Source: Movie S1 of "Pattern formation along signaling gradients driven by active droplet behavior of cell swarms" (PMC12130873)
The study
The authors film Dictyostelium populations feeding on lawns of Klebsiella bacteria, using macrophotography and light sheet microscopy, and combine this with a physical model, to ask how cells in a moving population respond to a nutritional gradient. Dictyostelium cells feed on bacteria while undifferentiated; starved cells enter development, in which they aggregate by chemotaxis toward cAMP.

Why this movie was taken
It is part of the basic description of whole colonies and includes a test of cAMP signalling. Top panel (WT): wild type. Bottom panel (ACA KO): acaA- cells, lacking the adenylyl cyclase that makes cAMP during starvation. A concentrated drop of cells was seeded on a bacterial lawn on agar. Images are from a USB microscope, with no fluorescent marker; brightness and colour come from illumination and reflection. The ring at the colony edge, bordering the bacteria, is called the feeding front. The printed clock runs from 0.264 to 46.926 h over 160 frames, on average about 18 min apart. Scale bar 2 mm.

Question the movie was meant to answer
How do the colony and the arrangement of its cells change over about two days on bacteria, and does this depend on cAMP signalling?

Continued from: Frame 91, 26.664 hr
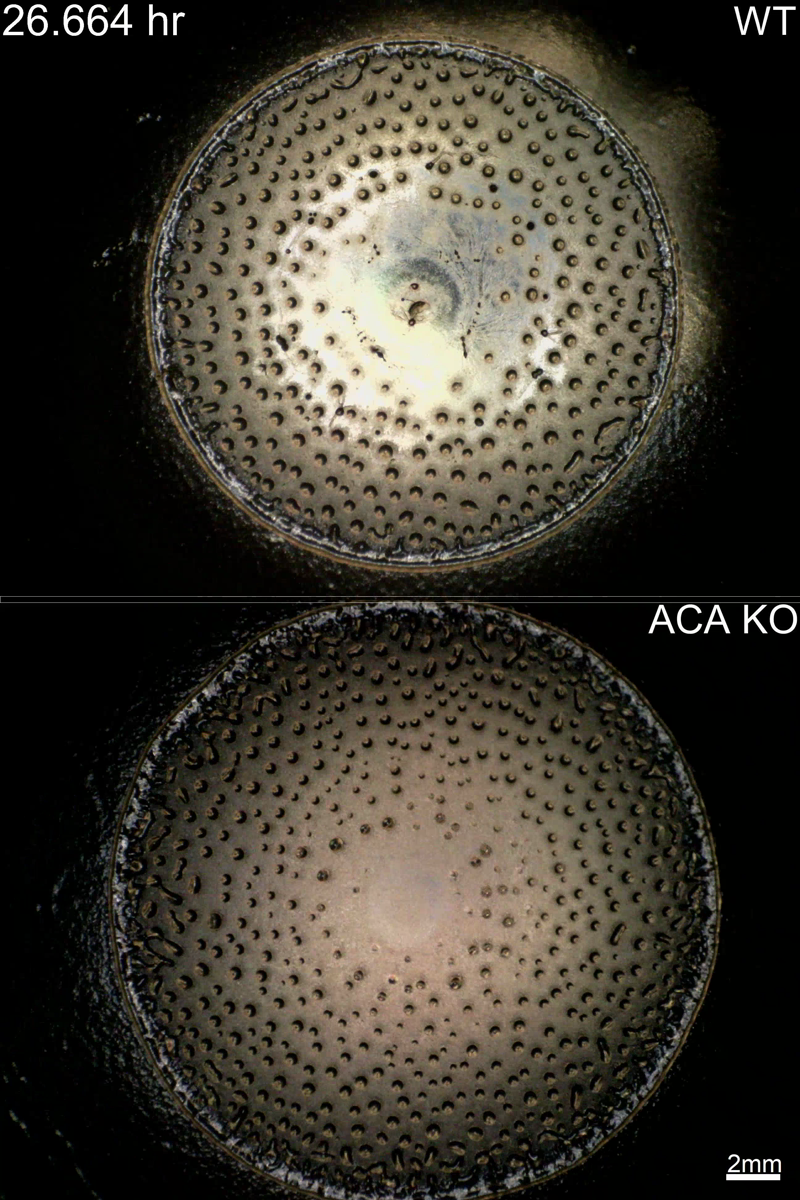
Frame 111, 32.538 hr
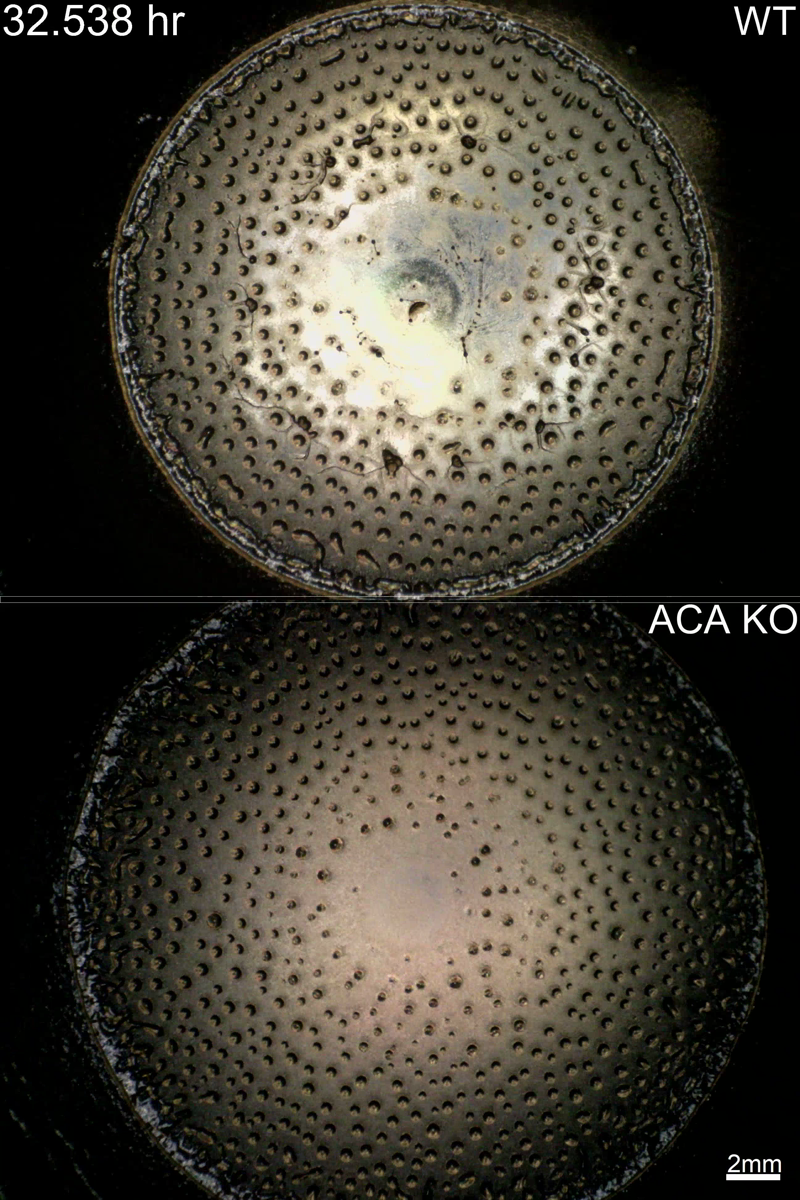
Wild-type aggregation competence has moved another step outward. Faint streams appear low in the colony by about 28.5 h and then around most of an annulus about 6.4 mm from the centre by 30.5 h. They drain into dense aggregates by 31.6–32.5 h, some touching shed mounds and so perhaps incorporating them, though most neighbouring mounds stay put. The front crossed this ground near 10.5 h, so the lag is about 19–20 h. Competence has advanced about 1.3 mm in some 7.5 h, a little slower than the front, perhaps because outer cells retained more food or cAMP signalling needs a sufficient local density.

The acaA- interior still lacks streams, but its oldest mounds are not inert: about 3–4 mm from the centre, mounds that were mottled near 28 h have each shrunk to a darker, more compact body in place by 32.5 h. So they condense rather than loosen, without exchanging cells in visible streams. Some wild-type inner mounds now look mottled too, so that change is not specific to losing ACA.

The fronts advance about 1.4 mm (wild type, near 4 µm/min) and 1.6–1.7 mm (acaA-). Wild type sheds another round of arcs and rods between 28.7 and 31 h, compatible with the 5 h rhythm.

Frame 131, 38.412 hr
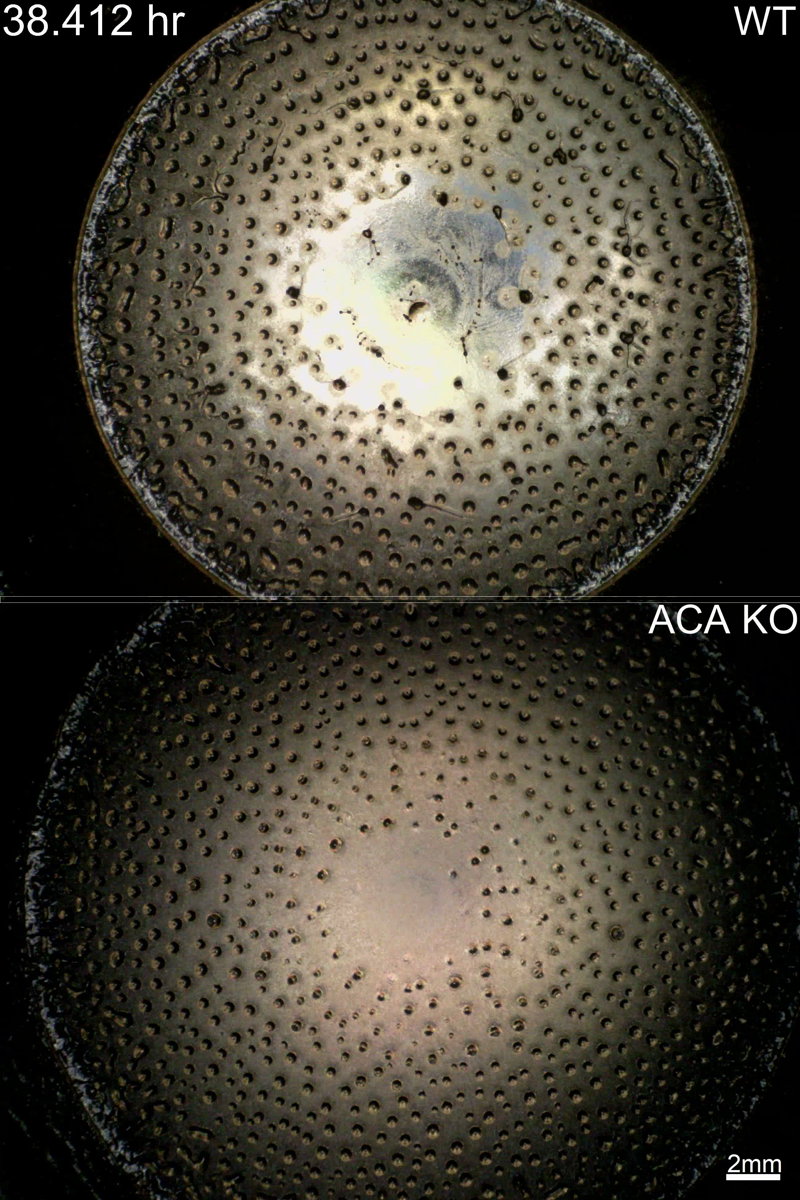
The innermost rings of wild-type shed mounds are now being drawn into aggregation themselves. From about 33 h streams appear among mounds 4–5 mm from the centre. By 34.6 h they link several mounds to shared points, the mounds thin to outlined discs, and by 36–38 h dense aggregates stand beside emptied, pale footprints. Shed mounds therefore can join the relay, but late, over 30 h after the front left them. Delayed starvation is a likely reason, since a mound could retain bacteria or better-fed cells.

The acaA- mounds change on a similar schedule but differently. Mottling followed by compaction has spread from about 3–4 mm near 28 h to 5–6 mm by 34–36 h, again some 30 h after the front passed, yet each mound condenses where it lies and none is linked by streams. The long delay thus does not seem to need ACA; drawing cells from one mound to another does.

Meanwhile the dispersed-cell annulus steps outward again, to roughly 7.5–8.5 mm by 35–38 h, a lag of about 16–17 h. Two waves of competence therefore seem to run through the same colony.

The fronts advance about 1.4 mm (wild type) and 1.6 mm (acaA-, now faint), and wild type sheds another round of rods and arcs.

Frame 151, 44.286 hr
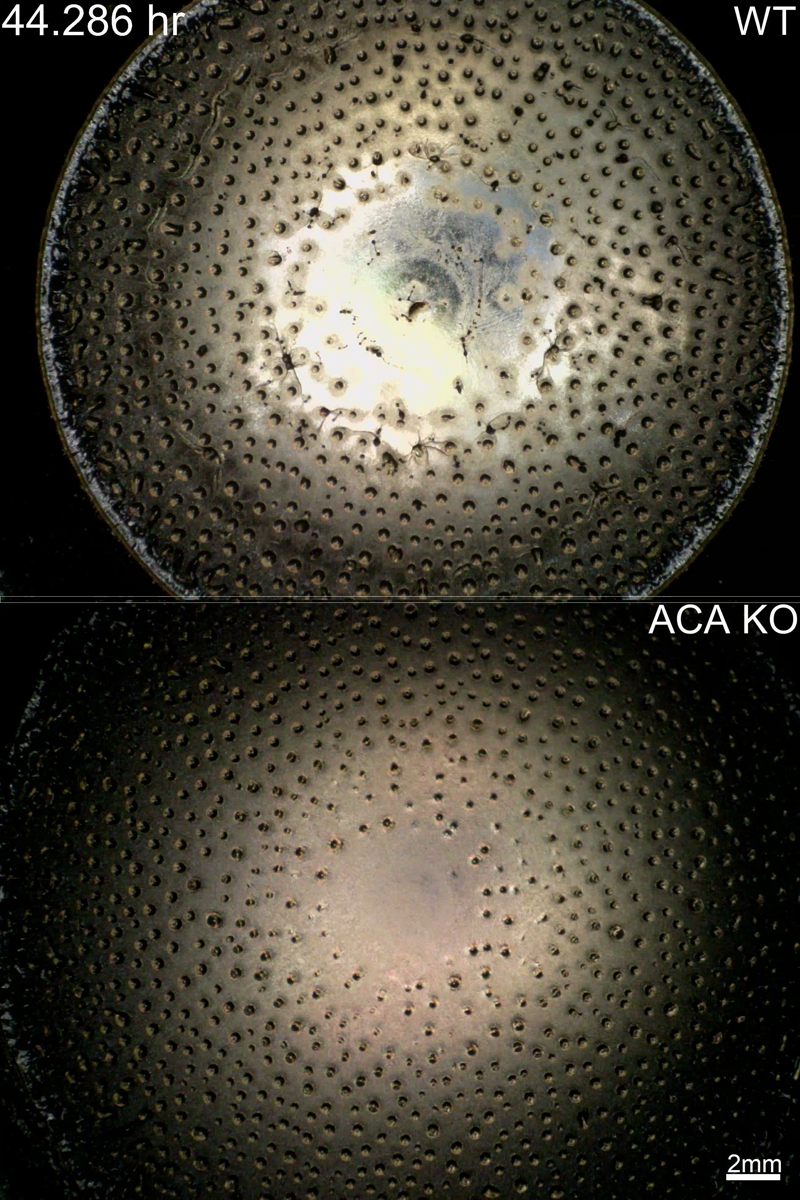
Both wild-type aggregation waves have moved outward together. In the shed mounds, the next ring out, about 5–5.5 mm from the centre, is now recruited: by 40.5 h cells leave neighbouring mounds along short branches, star-shaped streams peak near 42 h, and by 44.3 h they have drawn into compact centres, leaving smaller mounds on pale discs. The front crossed here about 35 h ago, so mounds again respond long after dispersed cells.

Dispersed cells stream at about 9–10.5 mm between 39.5 and 43.5 h, some 15–17 h after front passage. This annulus trails the front by about 4 mm, much as it did near 22 h, so competence keeps pace with the front and probably follows when food ran out. Several aggregates from the previous mound round shrink to small dots, and some have begun to lengthen, as early culmination or slug formation would look from above.

The acaA- mounds still form no streams, but compaction in place continues outward, reaching mounds 6–7 mm from the centre by about 40 h. The wild-type front advances about 1.3 mm; the acaA- front is leaving view.

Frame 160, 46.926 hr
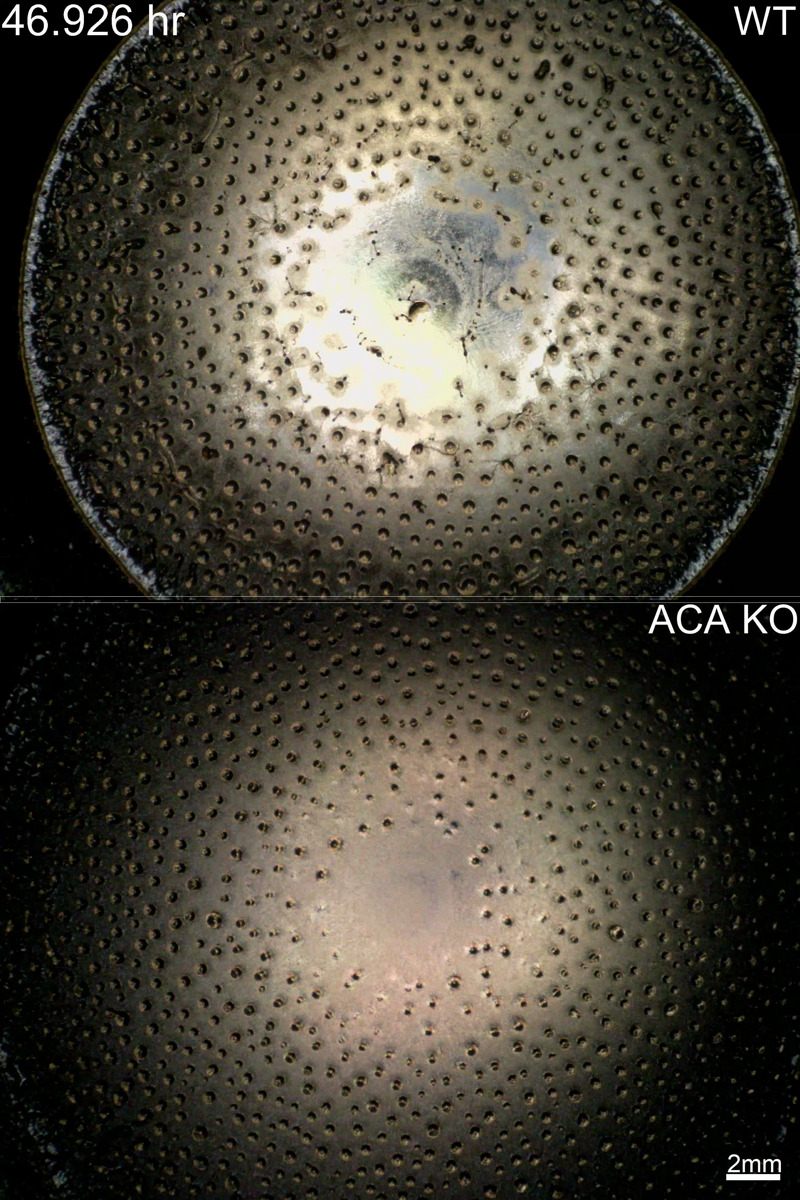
Both wild-type aggregation waves take one more step outward as the film ends, while the acaA- interior still forms no streams. The dispersed-cell streams seen at 44.3 h drain into dense bodies and fade within about an hour; by 46–47 h new ones run circumferentially almost 1 mm further out, near 11 mm on the lower left. They still trail the front by nearly 4 mm, supporting the idea that competence follows when food ran out. Among the shed mounds, the compact centres from the last round shrink, and several older ones lengthen and push out dark knobs that draw away on thin threads, probably slugs or young fruiting bodies. New star-shaped branches reach between mounds about 6 mm from the centre.

The wild-type front advances another 0.7 mm (near 4 µm/min), with recently shed rods still behind it; the acaA- front is largely out of view.

Across the two days, outward migration, shedding, rounding into mounds and the late condensing of old mounds all occur without ACA. Streaming, the emptying of mounds into shared centres and the forming of stalked heads are seen only in wild type, consistent with a need for cAMP relay.

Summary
Dictyostelium cells at the feeding front eat bacteria, probably proliferate, and move outward toward remaining food. From 0.3 to 47 h the wild-type front advances from about 4 to nearly 15 mm radius, near 4 µm/min; acaA- is some 15–20% faster (about 4.5 µm/min to 32 h) until it fades from view. The front repeatedly sheds cells from its rear. Fingers and arcs lose contact, then round into stationary mounds, probably through cell–cell cohesion, so concentric fields of mounds accumulate (7.3–20.8 h). Proliferation overfilling the band is my likely explanation, but the movie does not measure division.

In wild type, aggregation starts among the mounds at the colony centre (11.5–13 h), then dispersed cells stream nearby (13.5–16 h). Streaming steps outward: about 5 mm from the centre at 21–24 h, 6.4 mm at 28–33 h, 7.5–8.5 mm at 35–38 h and 11 mm by 47 h. The first aggregates become small heads on threads, probably fruiting bodies, by 24–26 h. From about 33 h, streams also empty the inner shed mounds. The acaA- interior forms no streams; from about 28 h its mounds mottle and condense in place, inner ones first.

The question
The colony expands steadily as a ring that leaves clumps of cells behind. Advance, shedding and rounding do not need ACA: both genotypes show them at 7.3 and 20.8 h. Streaming aggregation and the emptying of mounds appear only in wild type (14.9, 32.5 and 46.9 h), consistent with cAMP relay; late condensing of mounds does not need ACA.

The movie answers the large-scale question clearly, but the cAMP question only partly. It shows one colony per genotype, no cAMP readout and no rescue, and D. discoideum has two other adenylyl cyclases (PMC2952602). Individual cells are unresolved, so cell arrangement within the front and the mechanism of shedding remain inferred.

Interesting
1. Wild-type shedding seems to recur about every 5 h, while acaA- sheds less synchronously and starts with longer fingers. Wild-type mound rings lie roughly 1 mm apart, or 4–5 h of front travel, though the periodicity is weak; the study's film of cells on thin bacterial lines gives 4.35 h per event. Band growth could set a critical size for break-up. A genotype difference is weakly supported. Test: measure band cell number in replicate colonies while altering growth rate or adhesion.

2. Wild-type shed mounds join aggregation 33–35 h after front passage, whereas dispersed cells respond after about 15–20 h. The acaA- mounds condense after a similar 30 h or so, so the delay probably belongs to the mound, which may retain food, rather than to cAMP relay. I am confident of the delay, unsure of the cause. Test: label bacteria, and image cAMP and starvation reporters in mounds and neighbouring cells.

3. Dispersed-cell streaming forms an annulus about 4 mm behind the front from 22 to 46 h. Local starvation time probably sets competence, though cell density or signals from inner aggregates could contribute. Confidence is moderate. Test: change front speed or remove the colony centre, then see whether lag or distance is conserved.

